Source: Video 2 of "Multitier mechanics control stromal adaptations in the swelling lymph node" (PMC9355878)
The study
The authors immunise mice and ask which forces drive lymph node swelling and which structures resist it, using compression of whole nodes, laser cutting and imaging of the fibroblast networks.

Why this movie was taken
It shows the region used for laser cutting of the fibroblast network in living mice. An inguinal lymph node was surgically exposed in an anaesthetised FRC-mGFP mouse (Ccl19-Cre mTmG) and imaged with a spinning disc microscope at an interfollicular site, under the capsule. Membrane GFP, apparently shown in grey, marks cells with Ccl19-Cre activity, mainly fibroblastic reticular cells, the stromal cells that form the node's scaffold. Single panel, opening with a text card. The focus moves from the outside of the organ to the inside, so successive frames are mainly successive depths, not a process in time. Depth step, frame interval and scale are not given; whether this mouse was immunised is not stated.

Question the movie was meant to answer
Which labelled cells are met at different depths at this site, and how are they arranged?

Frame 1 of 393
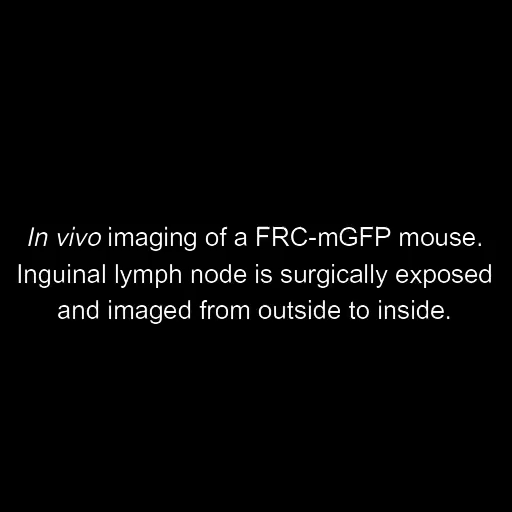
The system is the stromal scaffold of a living mouse lymph node, an organ that must hold its shape yet expand when an immune response fills it with lymphocytes. From other work, a collagenous capsule encloses the node, lymph flows through the subcapsular sinus beneath it, and fibroblastic reticular cells (FRCs) form a connected three-dimensional network in the parenchyma. FRCs wrap thin matrix conduits, secrete CCL19 and CCL21 that guide T cells and dendritic cells, and contract through actomyosin. That contractility makes the network a candidate for carrying the tension that resists swelling, which laser cutting can test by the recoil of severed strands.

In this mouse, Ccl19-Cre recombination switches cells permanently to membrane GFP, so the label records present or past Ccl19 promoter activity and outlines cell bodies and fine processes. Lymphocytes, and probably most capsule cells, should remain dark. Between B cell follicles, the focus will move inward from the capsule, asking where labelled cells begin and how they connect.

No tissue is visible yet: the opening card states only that the inguinal node is exposed and imaged from outside to inside. The network's state, including any tension or swelling, therefore cannot be judged, and later differences should be read first as depth.

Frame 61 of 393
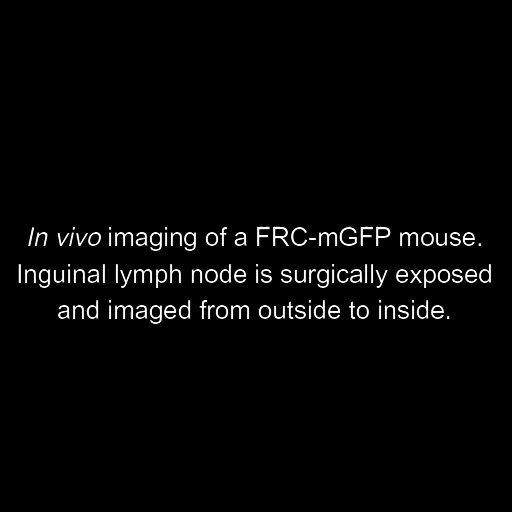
The lymph node has not come into view yet: the text card is unchanged through frame 61, so these frames record no depth, no elapsed tissue time and no behaviour of the fibroblastic reticular cells. The dark field here is the card's background and should not be read as an unlabelled capsule or an empty sinus lying above the network. Where the first mGFP-positive cells sit relative to the capsule, and how they join up, remains open until the focus enters the tissue.

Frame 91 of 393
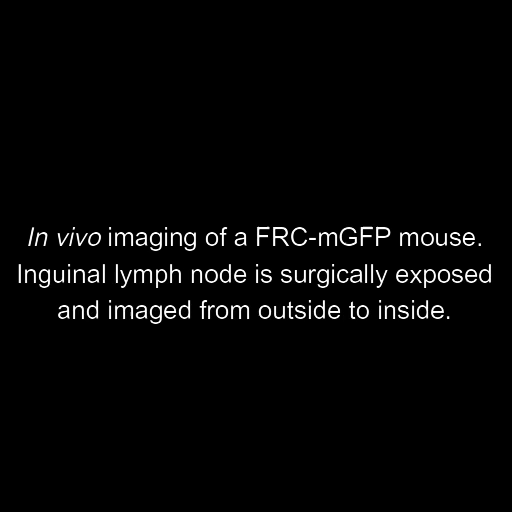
The node's stromal scaffold is still unseen: the same text card holds through frame 91, so this interval adds no depth and no evidence about how the fibroblastic reticular cells are arranged or loaded. Because the card occupies roughly the first quarter of the movie, frame number cannot be converted into distance below the capsule; depth can be counted only from the first tissue plane, and then only in relative terms. Whether mGFP-positive cells begin directly beneath the capsule or only deeper in the interfollicular parenchyma remains untested.

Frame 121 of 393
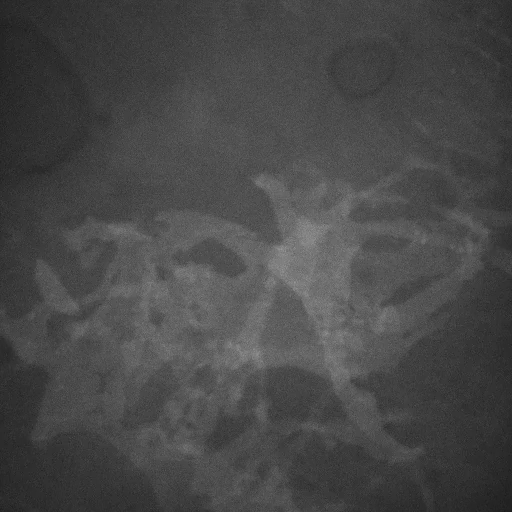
The first tissue plane shows that mGFP-positive stromal cells already lie near the node's outer surface, as broad, flattened sheets rather than a fine strand mesh. Because the reporter sits in the membrane, cells lying parallel to the surface appear as filled areas. Several taper into blunt arms that meet at junctions around large unlabelled gaps, while some sheets are pitted with small dark holes, perhaps where unlabelled cells or matrix pass through.

These could be flat capsular fibroblasts or stromal cells lining the subcapsular sinus; without a capsule or sinus marker I cannot separate them. In other work, Ccl19-Cre also labels marginal reticular cells beneath the sinus. If they prove capsular, my expectation that most capsule cells stay dark was too strict. The large rounded outlines nearby are probably fat cells around the node.

The sheet's appearance reflects the focus reaching tissue, not cells spreading, and its shape alone does not reveal tension.

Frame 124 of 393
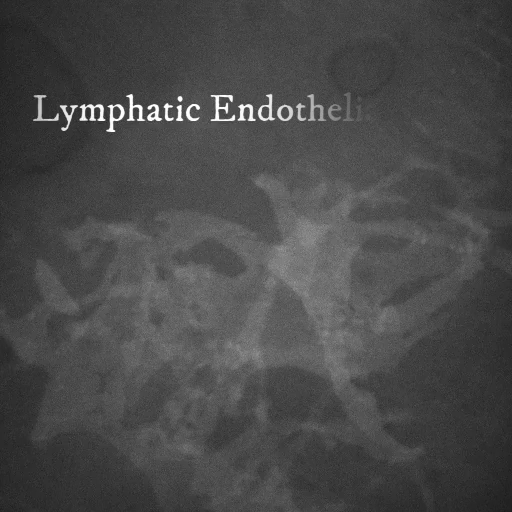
The flat mGFP-positive cells at this outer level are probably lymphatic endothelium, the lining of the lymph-filled spaces beneath the capsule: the authors' caption, still incomplete, begins "Lymphatic Endotheli…" over an unchanged tissue plane. That favours the sinus-lining reading over the capsular fibroblasts I also proposed, though it is the authors' identification, since no lymphatic marker is shown.

Broad, thin sheets suit cells that line a fluid space. In other work, the sinus endothelium forms a largely continuous layer, so the large dark gaps are probably unlabelled neighbouring cells or places where the layer leaves focus, rather than openings in the lining. The small pits could be passages for migrating cells, but nothing crosses them here.

The label probably reflects present or past Ccl19-Cre activity in some endothelial cells, so mGFP alone does not identify an FRC. These sheets should not be counted as the fibroblast network targeted for cutting.

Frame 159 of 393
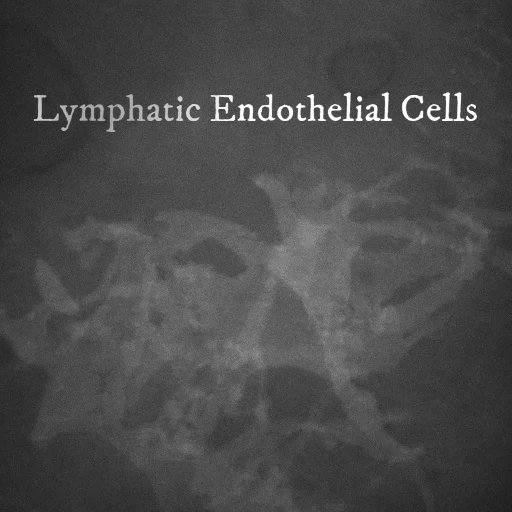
The lymphatic endothelial cells show no change here: every sheet, arm, pit and dark gap keeps its shape and place from frame 124 to 159. The plane is probably one image held while the caption is read, so this stillness says nothing about whether the cells are static or whether lymphocytes cross the pits.

The completed caption, "Lymphatic Endothelial Cells", confirms that the authors assign this outer layer to the lymphatic lining, not to fibroblasts, although mGFP itself cannot distinguish the two. The identification therefore rests on flat shape and position near the surface. It also leaves open whether each labelled cell here is endothelial, since the narrow arms could include fibroblasts seen through or beside the sheets.

The caption is starting to fade, so the focus will probably move deeper next, where a switch from broad sheets to thin, branching strands would mark entry into the reticular network.

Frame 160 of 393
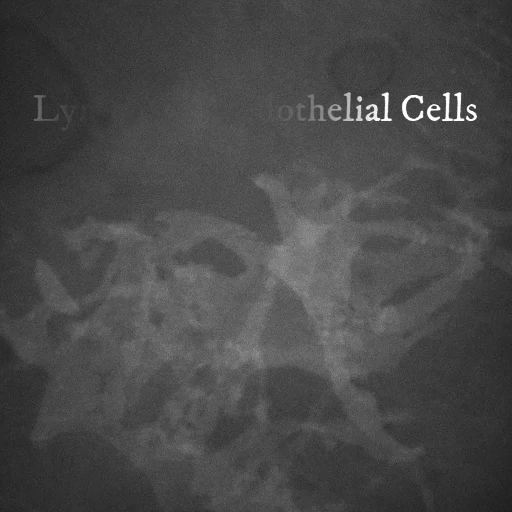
The lymphatic endothelial layer is unchanged between frames 159 and 160: the sheets, their tapering arms and the dark gap enclosed between them keep the same outlines, and only the authors' caption is fading. The focus is therefore still on the same outer plane, and nothing here reports movement, contraction or a new depth.

With part of the caption gone, the tissue beside the sheets proves to hold only a diffuse haze, with no mGFP-positive cell hidden behind the lettering. The labelled layer therefore ends there in this plane. Because a node's surface is curved, the lining probably passes out of focus at that edge, although a patch of endothelium that never recombined would look just as dark. Deeper planes could help separate these: labelled sheet appearing in the dark area would favour curvature.

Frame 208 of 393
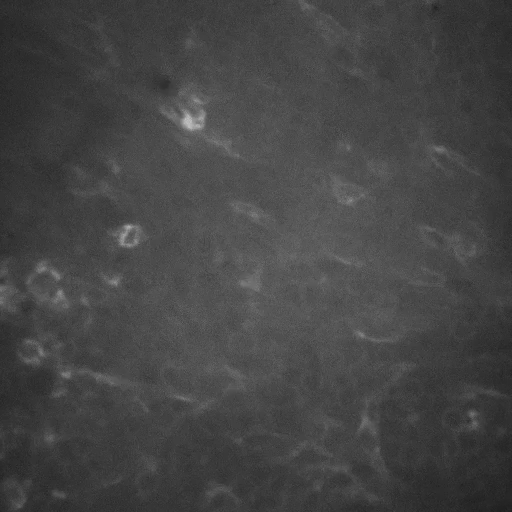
The focus leaves the lymphatic endothelium and enters a sparser layer of separate mGFP-positive cells; the endothelium itself is not retracting. The sheets are still sharp at frame 168, dim through 176 and 184, and are essentially gone by 192, as expected for a thin lining. Slender, roughly parallel profiles appear at the margin from about frame 170, while the sheets are still in view, and dominate by 188–192. They are probably fibroblasts or their processes within the capsule or at its inner edge. If this is capsule, the endothelium above it could belong to a lymphatic on or within the capsule, so my placement of it in the subcapsular sinus is less secure.

No labelled sheet appears in the formerly dark area, which weakens my curvature explanation. Instead, a compact, strongly labelled cell comes into focus there from about frame 194. From about 188 a small rounded profile sharpens and opens into a ring, and by 200–208 other rings and a branched cell have joined it. The rings show membrane around unlabelled interiors: rounded stromal cells in section, or processes wrapped around unlabelled neighbours. The branched cell fits a reticular fibroblast, but a continuous network is not yet visible.

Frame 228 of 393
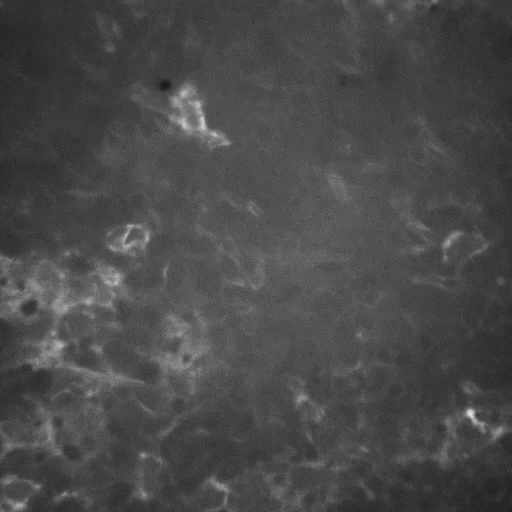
The focus is now reaching a connected layer of mGFP-positive stroma. Toward the left and lower edges, the rings that looked separate at frame 208 gain processes and join a mesh of membrane around rounded dark spaces, most clearly from frame 221. This corrects my view of those rings: several were the upper parts of a joined structure, although the ring just above the mesh widens yet stays isolated.

The dark spaces are probably unlabelled lymphocytes or macrophages held between stromal cells. This could be marginal reticular cells beneath the sinus, or reticular cells just below them; a nearby hazy patch with small holes could instead be perforated lymphatic endothelium.

The centre still shows only sparse, faint profiles, so the mesh is probably met at different depths across a curved or tilted surface. One straight process persists while its far end leaves focus, suggesting that it slopes through the tissue. The branched cell I noted has faded, so its link to this mesh is unproven.

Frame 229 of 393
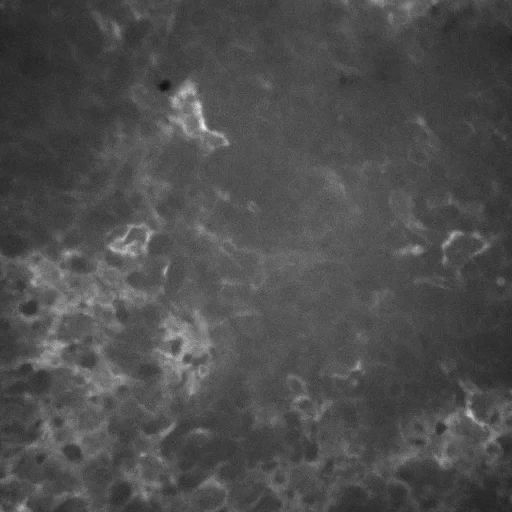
The focus has jumped further into the mGFP-positive stroma, where the cells form broader, more confluent membrane around many rounded dark spaces. Several spaces keep their positions, including the darkest one at the left of the mesh, so this is a deeper slice of the same structure rather than tissue sliding sideways. The tissue changes several times more here than at any preceding step, so some depth may have been skipped. The straight process has almost vanished across this jump, which therefore does not show how flat it lay.

The hazy patch beside the mesh sharpens into a ragged sheet pierced by several holes. That suits either perforated sinus-floor endothelium or a reticular cell spread around unlabelled leukocytes; nothing seen passing through the holes decides between them.

Labelled stroma also becomes more continuous along the lower margin and toward the lower right, while the centre stays sparse, supporting a layer met at different depths. The isolated ring now nearly borders the mesh, but no join is resolved.

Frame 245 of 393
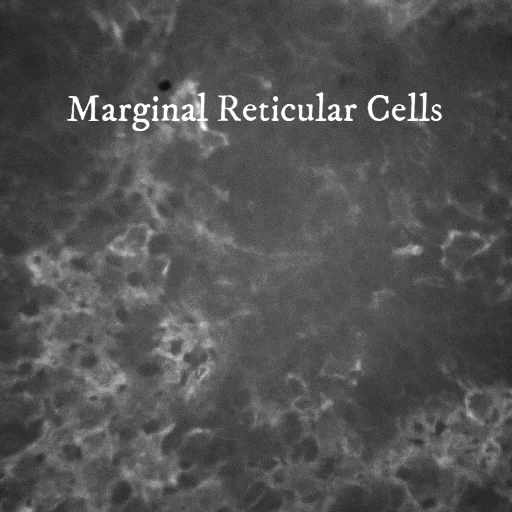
The focus settles within the layer the authors name "Marginal Reticular Cells", stromal cells that in other work line the tissue side of the subcapsular sinus and make CXCL13. This supports the marginal reading of the mesh, though mGFP shows only Ccl19-Cre history, so position and shape carry the identification.

The cells form a dense lattice of short, branching membranes around closely packed, rounded unlabelled spaces, probably leukocytes. The patch I described as a ragged sheet resolves into strands around its holes, which favours reticular cells over perforated endothelium. Above the mesh, a branched strand emerges by frame 240 and descends toward the once-isolated ring, while new membrane fills in around the ring's base; the ring now looks like part of the network, though an exact join is unresolved.

The centre remains sparse apart from thin, faint fibres, so the marginal layer there is probably still deeper. From frame 240 the tissue hardly changes, consistent with a held plane, so its stillness says nothing about cell motility or tension.

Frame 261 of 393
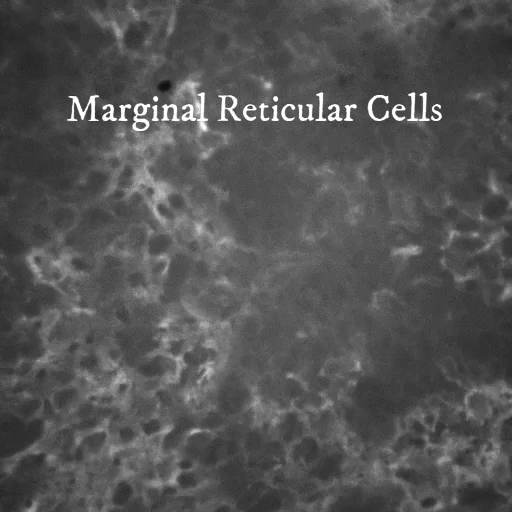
The focus moves deeper into the marginal reticular layer, where the mGFP-positive cells look less like patches of membrane and more like an open lattice. In the left-hand mesh, thin walls now outline many rounded unlabelled spaces, including one wide space bordered by a newly sharp, branched strand. The spaces are probably leukocytes, singly or in small groups, packed between stromal processes. Several keep their positions, so this is a deeper slice of the same structure, not stroma loosening or lymphocytes pushing it apart.

The branched strand above the mesh has become a broad, perforated band running down toward it, so the labelled stroma is nearly continuous along that side. The once-isolated ring has largely faded, leaving its exact join unresolved.

Lattice also fills in at the lower margin and around the right-hand cell group. The centre stays mostly unlabelled as its faint fibres weaken, which fits a layer lying deeper there, though an area without recombined cells remains possible.

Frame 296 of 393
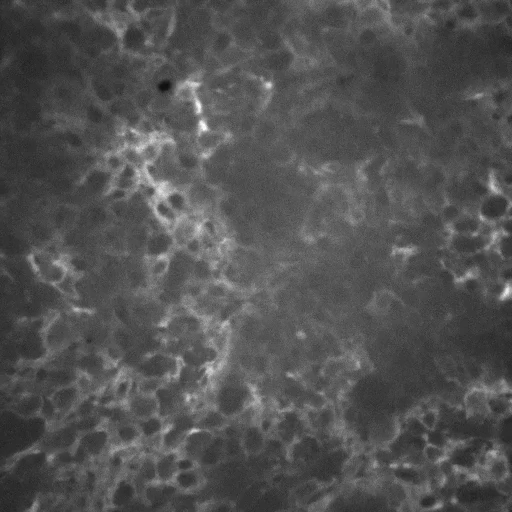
The focus goes slightly deeper, and the mGFP-positive stroma resolves into a clearer network of branching walls around unlabelled cells, probably leukocytes. The plane is held until frame 282, then moves inward at 283, 292 and 296. The perforated band sharpens from hazy membrane into strands around rounded spaces, and the right-hand group becomes several closed compartments sharing thick walls. Many spaces stay in place, so this is depth rather than remodelling.

This open, wall-sharing form suits reticular cells that support the tissue while leaving room for lymphocytes. The authors' marginal label has gone, so these may be marginal cells or the first interfollicular FRCs; mGFP cannot mark that boundary. A thick, bright strand ends in a small loop beside the band, without a resolved join.

The centre still has not filled in, which weakens my idea that the same layer simply lay deeper there. It could be the edge of a B cell follicle, since B cell zone reticular cells are underrepresented in Ccl19-Cre labelling (PMC12651234), but no B cell marker tests this.

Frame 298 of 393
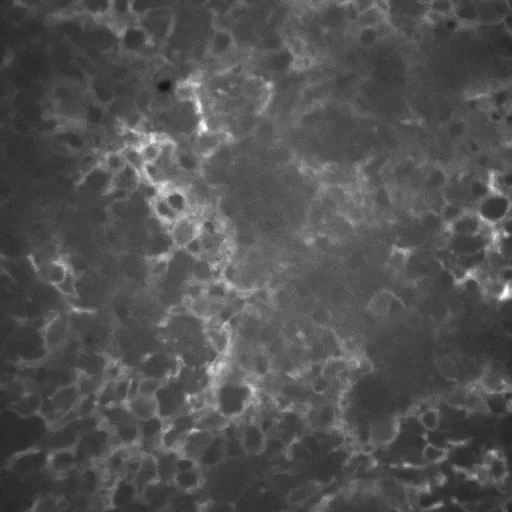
The mGFP-positive stroma is now cut through more of its thin, connecting walls, as the focus takes one distinct step inward at frame 298 after no change between 296 and 297. At the foot of the perforated band, a wide unlabelled space gains a sharp, angular outline, and the band's membrane runs into its wall. The right-hand group's largest compartment also becomes more crisply enclosed. Both keep their positions, so this is a deeper section, not walls closing around cells.

Such shared walls are what a reticular scaffold would need to transmit force between neighbouring cells, though shape alone does not show that it is loaded. The larger spaces could hold a macrophage or several lymphocytes, or be a vessel in section.

The sparse centre is not entirely without stroma: a short branch now reaches into it from the band, and a slender strand appears toward the lower network. These could be processes bordering a follicle, which remains unconfirmed.

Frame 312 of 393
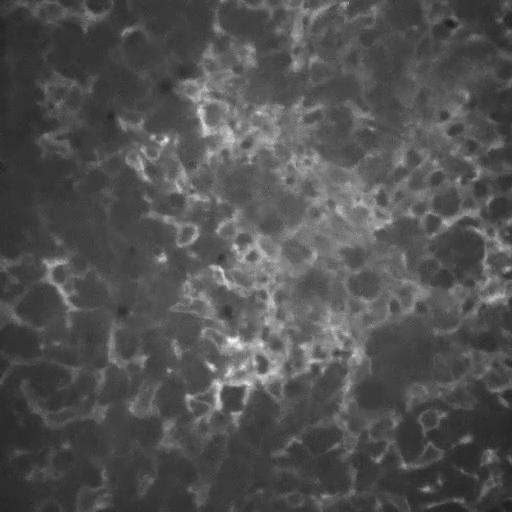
The focus descends in several steps, and the mGFP-positive lattice now appears in the once-sparse centre while it thins out elsewhere. Starting at frame 301, and most clearly by 310, branching walls around many small, rounded unlabelled spaces fill the centre from the band and from the right-hand group. Toward the left and lower edges, the dense mesh gives way to fewer, longer strands around wider gaps.

The likeliest reading is a tilted or dipping marginal layer, reached later in the centre, with more open interfollicular FRC stroma already exposed at the sides. This revives the depth explanation I had weakened and argues against the whole centre being a follicle, although a patch to its lower right stays unlabelled and could still be one.

The wide angular space keeps its place but becomes squarish, with strands leaving its corners. Such junctions could carry force between FRCs, yet shape alone cannot show tension. Its contents, and whether it is a vessel, remain unknown.

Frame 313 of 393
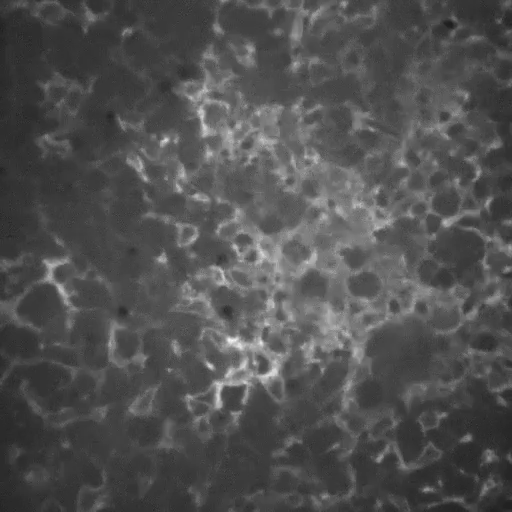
The focus goes one step deeper, and the mGFP-positive stroma in the centre and toward the right now encloses its unlabelled neighbours more distinctly. Two rounded spaces side by side, vague at frame 312, gain crisp edges within a hazy expanse of membrane, while the other spaces around them keep their places. This is a new section, not cells arriving or stroma closing around them. The haze probably comes from broad stromal processes lying nearly flat in the plane, as in the marginal layer met earlier at the sides.

The spaces differ several-fold in width. The smallest could each hold one lymphocyte; the larger ones could hold a macrophage, a lymphocyte group or a vessel. Above the widest space on the right, a membrane strand sharpens into a thick, straight process, and beside the squarish space a small closed loop becomes clearer.

The large patch to the lower right stays unlabelled but now has a clearer upper border, so it remains a possible follicle edge. Some strands at the lower left fade, consistent with sparser stroma there.

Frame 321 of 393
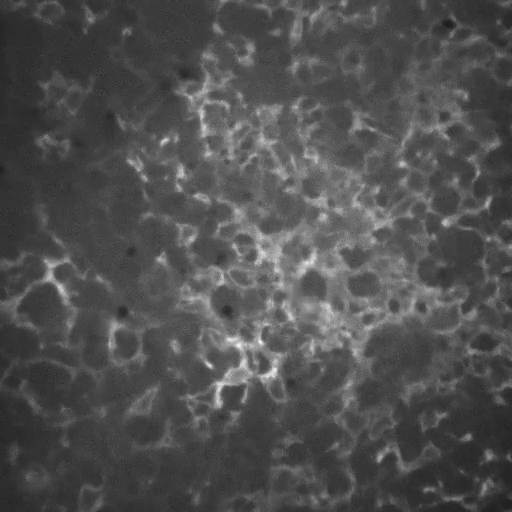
The focus moves deeper into the centre in small steps between frames 314 and 318, then barely changes, and the broad mGFP-positive membrane there begins to give way to separate strands. In the upper centre, haze resolves into short branching processes, and toward the right into longer, narrow ones between the unlabelled spaces. This fits leaving flat marginal cell processes for a more open reticular network, as happened earlier at the sides. The paired rounded spaces keep their places, so the stroma has been sectioned deeper rather than remodelled.

Near the squarish space, bright walls still meet at shared corners, and a small patch of membrane fills the junction above it, probably a stromal cell body or flattened process from which strands branch. At the left, an isolated compartment becomes more completely enclosed.

The large unlabelled patch loses its crisp upper border, and faint membrane appears around its margins. That weakens my follicle-edge reading and favours a local pocket of unlabelled cells or a vessel, though neither is identified.

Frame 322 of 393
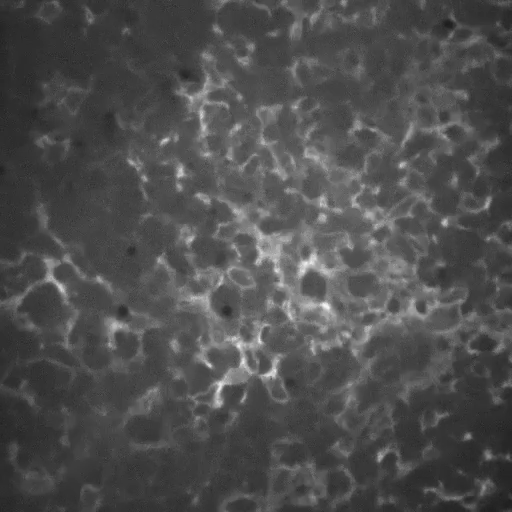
The focus takes another distinct step inward, and the mGFP-positive stroma in the centre changes from hazy, nearly flat membrane into separate branching cells. At the centre-left, a broad patch sharpens into what is probably an FRC body, with arms running between unlabelled neighbours. Above it, a slender strand now crosses tissue that was diffuse at frame 321, and toward the upper right short processes join around clearer gaps. This strengthens the reading that the flat marginal layer is giving way to open reticular stroma here too.

The paired spaces stay in place, but the left one becomes angular beneath a thick, bright wall while the right one loses its crisp rim. Walls with corners suit processes stretched between junctions, though a section through packed cells could look the same, so tension is not shown.

The wide space at the right also loses its continuous border, so it is probably a pocket between strands rather than a vessel. Membrane haze encroaches further on the large unlabelled patch, weakening the follicle reading again.

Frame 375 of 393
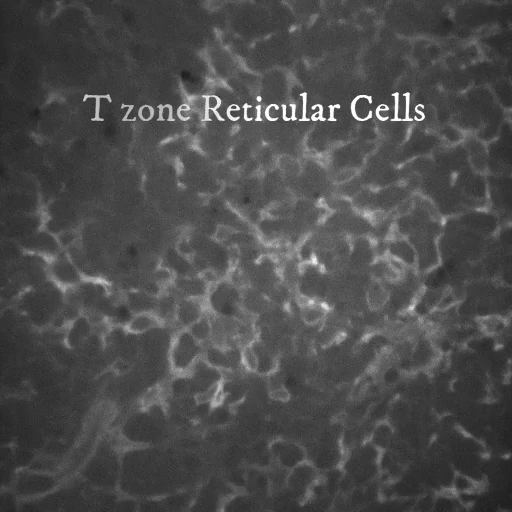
The focus has passed below the marginal layer into what the authors label "T zone Reticular Cells", the FRCs that in other work guide T cells and dendritic cells with CCL19 and CCL21. The dense central membrane changes little up to frame 336, then gives way in one large step at 337 to longer, thinner mGFP-positive strands around wider unlabelled spaces, probably filled with lymphocytes. Depth may have been skipped there, so the tissue border could be more gradual than it looks. In the centre several strands converge on one branched junction, while at the right a long, angular strand borders a broad gap. This connected mesh could transmit force between FRCs, though tension can't be read from shape.

At the lower left, a hazy streak resolves in the same step into two roughly parallel walls of a tube-like structure with strands branching from its side. It is probably a blood vessel sheathed by FRCs, but no vessel marker confirms this.

Hazy, oblique membrane now crosses the large lower-right patch, so I would drop the follicle reading there. From about frame 339 the same plane appears held, so its stillness says nothing about cell motility.

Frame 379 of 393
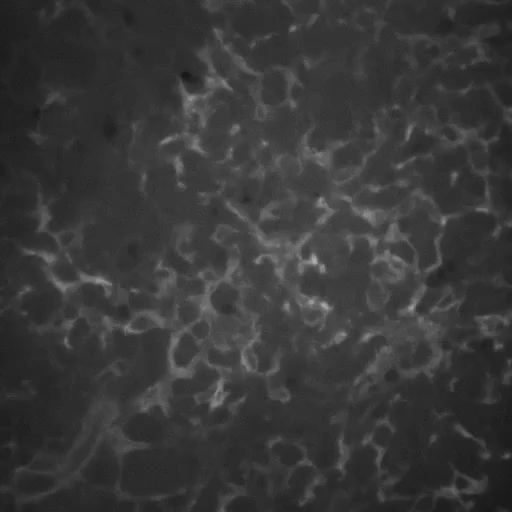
The T zone reticular network does not change here: the converging central strands, the angular strand at the right and the tube-like structure at the lower left all keep their shapes and places from frame 375 to 379. The mGFP-positive membrane and the unlabelled background darken together, slightly at frame 378 and clearly at 379, with no strand leaving focus. This is probably the movie fading out, rather than the reporter bleaching or the focus going deeper.

As the authors' caption clears, more of the same FRC mesh appears above the centre. A rounded unlabelled space is enclosed by membrane with a smaller loop at its foot, and a branched cluster lies to its left. The larger space could hold several lymphocytes or be a small vessel in section, but no marker decides this. The network therefore continues across the upper centre, while the upper left stays sparsely labelled. That region could be a follicle edge or simply a wider gap in the mesh.

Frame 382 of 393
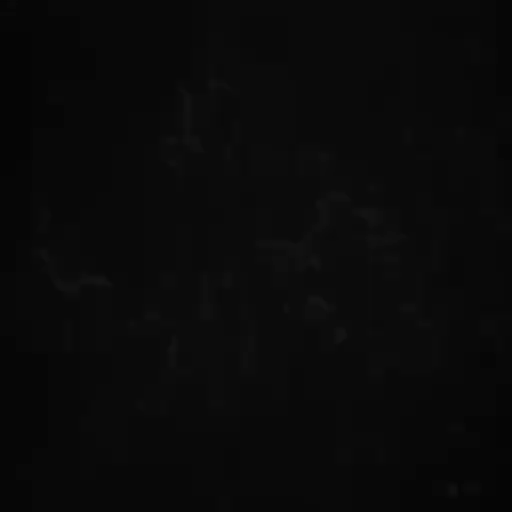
The T zone reticular network shows no biological change here: from frame 379 to 382 the converging central strands, the branched strand at the left and the spaces between them dim together in place until almost nothing remains. This confirms the fade-out I suspected. A deeper focus would have brought new strands in as others blurred, and bleaching would not also darken the background to black. The broken strands at frame 382 are what the fade and compression leave, not severed or retracting FRC processes.

The sequence therefore ends within the T zone FRC mesh. By the authors' labels, the focus met flat lymphatic endothelium, then the dense lattice of marginal reticular cells, then longer FRC strands around wider unlabelled spaces, probably filled with lymphocytes. That connected mesh offers strands to cut, but with no cut shown, its tension remains untested here, as do the vessel-like tube and the sparse upper left.

